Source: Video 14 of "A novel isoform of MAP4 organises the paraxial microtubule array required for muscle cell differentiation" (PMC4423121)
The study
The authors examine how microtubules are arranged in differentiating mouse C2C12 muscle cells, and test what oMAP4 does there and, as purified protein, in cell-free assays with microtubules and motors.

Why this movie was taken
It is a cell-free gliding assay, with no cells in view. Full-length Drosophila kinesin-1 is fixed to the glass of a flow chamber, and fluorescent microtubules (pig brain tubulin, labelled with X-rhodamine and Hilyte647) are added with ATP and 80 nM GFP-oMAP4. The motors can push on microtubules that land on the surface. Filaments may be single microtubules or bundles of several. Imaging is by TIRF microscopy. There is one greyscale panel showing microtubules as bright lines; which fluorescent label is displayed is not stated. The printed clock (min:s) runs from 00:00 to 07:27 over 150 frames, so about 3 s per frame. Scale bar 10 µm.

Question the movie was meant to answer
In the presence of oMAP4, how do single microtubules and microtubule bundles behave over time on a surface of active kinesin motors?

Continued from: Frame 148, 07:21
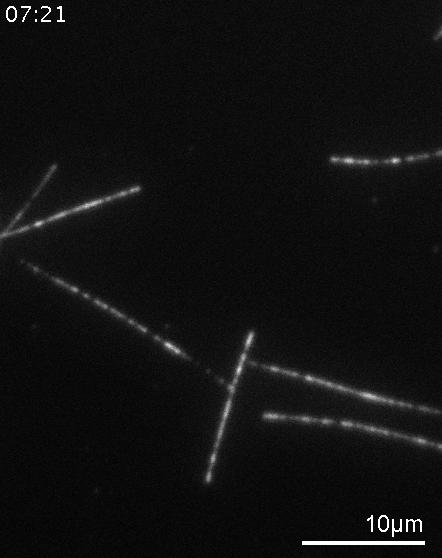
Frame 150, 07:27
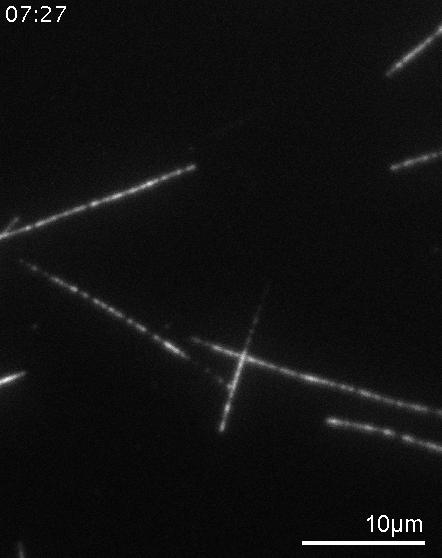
Kinesin-1 ends the movie still driving singles at about 0.8–0.9 µm/s beside a nearly stationary bundle, so the motors remained active for over seven minutes. The steep crosser and the oppositely moving single pass through each other at nearly 90° without capture. The single reaches about 0.83 µm/s, while the crosser continues at 0.7–0.75. By 07:27 the crosser's front, which had brightened at 07:21, is dim again beyond the crossing. The other filament probably passed beneath it and lifted it away from the motors.

That single now runs about 1.5 µm from the bundle's bright right-hand end without touching it. Its path would converge with the bundle at roughly 10°, so this near-parallel crosslinking test remains unresolved.

The bundle shifts no more than about 0.1 µm further. Overall, oMAP4 did not stop singles here, while bundled microtubules resisted the motors. The landed bundle's antiparallel break-up supports opposed pushing across crosslinks as the cause. For the lasting bundle this is likely but unproven, since adhesion was never excluded.

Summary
Glass-bound kinesin-1 pushes microtubules along their own axes, while soluble oMAP4 can link neighbouring filaments. From 00:15 to 07:27 singles mostly glide at 0.8–0.9 µm/s, near the 0.87–0.97 µm/s reported for Drosophila kinesin-1 without added MAPs (PMC3108588), so 80 nM oMAP4 leaves the motors working. Singles cross and part without lasting capture, although some slow, bow or lift off the surface and resettle.

The original bundle, about 20 µm long, stays nearly still. It shifts about 0.3 µm late in the interval to 04:30, then roughly 1 µm between 06:24 and 07:27, dozens of times slower than singles. It moves as a unit, with no resolved sliding apart; its right tip is covered by another filament from 07:15.

A second bundle lands at about 02:33. Motors push its upper end toward its resisting pronged end, buckling it into an S-bend by 02:54. Members peel off in opposite directions between 02:57 and 03:06. The pronged part splits by 03:27, with one filament speeding up from 0.2 to 0.85 µm/s as overlap is lost. The freed filaments leave as ordinary singles, so opposed motors working against breakable crosslinks probably caused the arrest.

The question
The movie answers this partly. It shows clearly that singles glide while bundled microtubules resist the same motors: the original bundle barely moves between 00:00 and 07:27 while singles pass it. The landed bundle (02:39–03:33) supports the mechanism. It buckles, then its members leave in opposite directions, as expected for antiparallel filaments whose crosslinks oppose sliding until they fail.

The movie does not show that oMAP4 supplies those crosslinks, because its GFP signal is not displayed and there is no oMAP4-free control. The study's companion Video 13 makes it plausible: with the same 80 nM GFP-oMAP4, growing microtubules zipper into antiparallel bundles. Polarity is unmarked. Late creep argues against rigid adhesion of the original bundle, but weaker sticking remains possible. Only two bundles were seen.

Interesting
First, resistance may scale with overlap. The upward filament of the landed bundle accelerated as its overlap shrank (03:18–03:27), which could mean each oMAP4 link adds drag. I am only moderately confident: this is one event, and a third filament broke free from the same bundle at the same time. Tracking speed against overlap length and GFP-oMAP4 intensity in polarity-marked pairs would test it.

Second, crossings did not become bundles, even at about 20–25°, although growing microtubules do zipper at this oMAP4 concentration in Video 13. Crosslinking may need long, nearly parallel contact, or gliding may outpace it. I am confident about the lack of capture, but not the cause; the 10° approach at 07:27 was unresolved. Varying crossing angle, ATP and oMAP4 concentration would separate these. A newcomer bowed and slowed near a departing single (06:45–06:51), hinting at brief links.

Third, the original bundle's creep could reflect a small imbalance between opposed motors, or slow release from the glass. Some of it came with a crossing filament: a 0.3 µm step accompanied one single's departure (06:27–06:33), and a 0.15 µm displacement reversed as another left (03:06–03:21). I am fairly sure of the larger movements, but unsure of their cause. Polarity marks, bundles of known composition and motor-free surfaces would distinguish them.

